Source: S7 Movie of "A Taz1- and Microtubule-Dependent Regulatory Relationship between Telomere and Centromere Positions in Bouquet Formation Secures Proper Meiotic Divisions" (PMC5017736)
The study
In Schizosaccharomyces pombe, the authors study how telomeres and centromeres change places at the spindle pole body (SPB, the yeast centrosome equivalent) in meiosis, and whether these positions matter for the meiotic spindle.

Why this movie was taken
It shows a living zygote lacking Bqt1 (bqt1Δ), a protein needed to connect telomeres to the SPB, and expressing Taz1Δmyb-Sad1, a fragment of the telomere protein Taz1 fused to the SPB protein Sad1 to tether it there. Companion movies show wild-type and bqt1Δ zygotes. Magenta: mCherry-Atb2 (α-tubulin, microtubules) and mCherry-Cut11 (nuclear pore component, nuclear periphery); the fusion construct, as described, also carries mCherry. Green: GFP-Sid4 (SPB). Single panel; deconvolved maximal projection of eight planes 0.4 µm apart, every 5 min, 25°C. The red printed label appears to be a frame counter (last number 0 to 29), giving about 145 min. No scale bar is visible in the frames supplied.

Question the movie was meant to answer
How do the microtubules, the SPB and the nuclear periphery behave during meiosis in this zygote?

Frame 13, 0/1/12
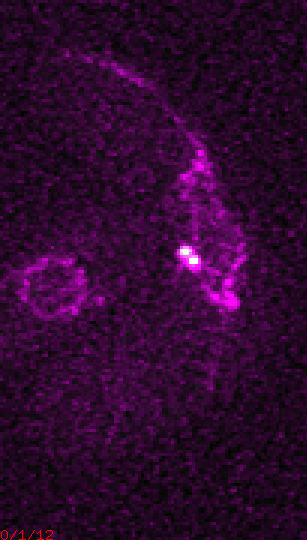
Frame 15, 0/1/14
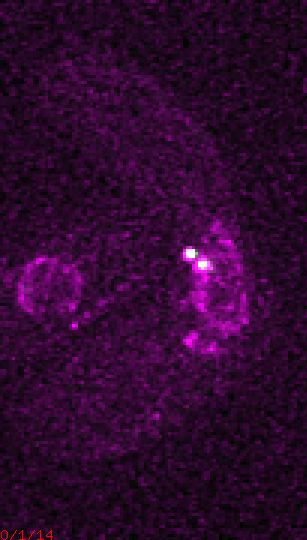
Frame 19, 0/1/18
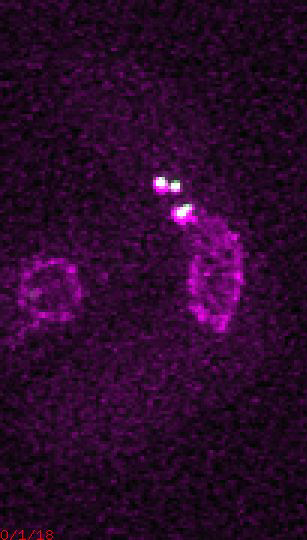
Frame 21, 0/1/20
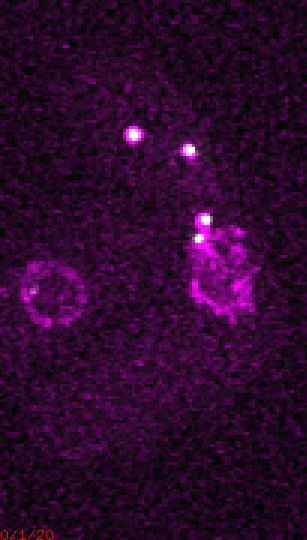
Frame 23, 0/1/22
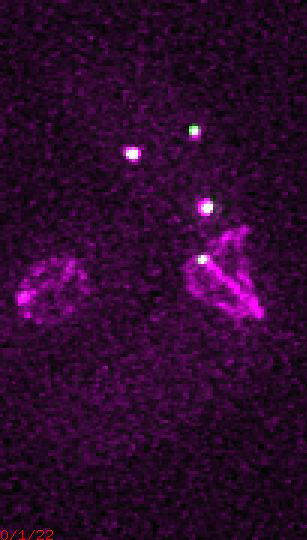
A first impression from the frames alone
SPB-associated mCherry is shared about equally at the first split but unequally at the second. After the first separation (frames 10 to 15) both bodies carry similarly strong mCherry. After the second, each pair has one rich and one poor member, and the two rich foci remain bright while the poor ones become mostly Sid4. Inference: the fusion may have been available when the first new SPB was made but limiting for the second generation, so stable fusion marks older SPBs. Tubulin and Cut11 share the fluorophore, and saturation could conceal an earlier difference.

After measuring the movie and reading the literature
Only two of four spindle poles keep tether
In the one yeast cell filmed, red signal from what is probably an artificial tether protein ends up strong on only one spindle-pole organizer in each of two sister pairs, after being strong on both organizers a division earlier; which one is older was not tested.

What cannot be settled comes first: there is one zygote, no marker of spindle pole body (SPB) age, clipped red, and three mCherry proteins in one channel. No other supplied movie carries the tether.

What is seen is a clear late difference. After the second split, 2 of 2 pairs hold one red-rich and one red-poor SPB, in 7 of 7 frames from 24 to 30. At frame 28 red is 242 versus 129 and 249 versus 22, with Sid4-GFP at 226/230 and 224/175. Background is steady across the movie, so bleaching or rescaling of the whole image does not explain it.

The rich signal is probably the tether, Taz1delta-myb-Sad1-mCherry, because these SPBs lie off the envelope with no visible microtubules and stay clipped beside their dim sisters. Wild-type SPBs after meiosis II read 65 or less in 19 of 20 measurements. That comparison is approximate: this movie is displayed brighter, and control SPBs do clip at other stages, including wild type at frames 17-18 and bqt1-delta beside its spindle.

The time course is messier than first reported. The upper poor SPB is dim at frame 19, nearly matches its sister at 21, then fades. The lower pair is reversed at 22 before separating by 24. Tubulin and Cut11 probably add red then, so loss after equal sharing remains a serious rival.

The claimed equality at the first split is not established. Both bodies are clipped in 8 of 8 frames. A width test that detects the later upper-pair contrast finds no contrast that large, but the body nearer the nucleus is wider in 3 of 3 frames from 15 to 17, where the envelope touches it. That both carried tether is inferred mainly because each gave one rich descendant.

A plain account fits: the tether stays on existing SPBs and the last-made ones get little. That rich means old, and that supply was limiting, are untested. Both parents carry the construct, so two parental loads could also explain the first split.

The paper shows this cell in Fig 9A without marking the difference; Figs 7, 8 and 10 and the strain table do not address it. The nearest paper opened uses Ppc89-mCherry intensity to tell old from new fission yeast SPBs, so this is a new case of a known kind. One poor SPB of two, and neither rich one, meets a spindle-like bar: a lead, too few to count as evidence. A tether in its own colour, unclipped, with an age marker, would decide.

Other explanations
Probabilities overlap.
1. First split also unequal, hidden by clipping: 0.4. For: 8 of 8 frames clipped; near body wider in 3 of 3 frames 15-17. Against: width never shows the contrast seen in the upper second pair from frame 23.
2. The two first bodies are the two tagged parental SPBs (or their material) separating: 0.15. For: both parents tagged. Against: one clipped spot at frame 1, count then 2 to 4 as in wild type. No age marker, so not excluded; it would need no new supply at the first split.
3. Both sisters receive fusion, one then loses it: 0.25. For: poor bodies are bright around 21-22 and dim by 24; the lower pair is reversed at 22. Against: wild-type SPBs show the same rise and fall without fusion; the upper poor body is already dim at 19.
4. Late-maturing mCherry on new SPBs: 0.05. Poor bodies dim over about 55 min.
5. Nuclear contact or spindle attachment alone sets the state: 0.07. Upper poor body is as detached as its rich sister; lower poor body is at the nucleus, 1 of 2 each way.
6. SPB fragments rather than duplicates: 0.07. Four Sid4 bodies, the expected number, argue against.
7. Late rich/poor labels swapped between frames: 0.1; would not remove the 2 rich, 2 poor count.

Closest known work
Nearest opened: PMC9015813 (passages). Fission yeast SPBs; old and new told apart by Ppc89-mCherry intensity. Same: mCherry amount on an SPB component taken as a sign of age. Different: native core protein, asynchronously growing cells in G2/M. What is left as new: a Sad1-based tether, in meiosis, one rich and one poor body in 2 of 2 second-generation pairs of one mutant cell.
PMC5017736 (source, opened): cites loss of Sad1 from the SPB without telomere-SPB association; not sister-specific.
PMC8435293 (passages): detached SPBs and self-assembled spindles in bqt1-delta sad1.2; not unequal tether.
PMC5981266 (passages): SPB duplication review; nothing on this in the passages read.
PMC5266553 (keyword passages): budding-yeast SPB re-duplication; returned passages not informative on age.
Memory only: Grallert 2004 (PMC406291 not available) and budding-yeast SPB age in spore-number control. Leads, not tests.

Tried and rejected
Censored Gaussian fits (width limit in 5 of 8 first-pair frames). A numerical claim of equality (clipping; near body wider at 15-17). Reading frames 20-23 as fusion (wild type gains red then). Claiming residual fusion on the upper poor body: its red of 108-183 is above the wild-type baseline, but S7 is displayed brighter, so it may be no more than background mCherry plus scaling. S6 as a clean baseline (crowded SPBs, some clipping). Global bleaching or frame rescaling (background steady, sisters diverge). My earlier statement that wild-type SPBs between divisions show no clipping was too strong: true at frames 15-16 (3 px at 14), false at 17-18.

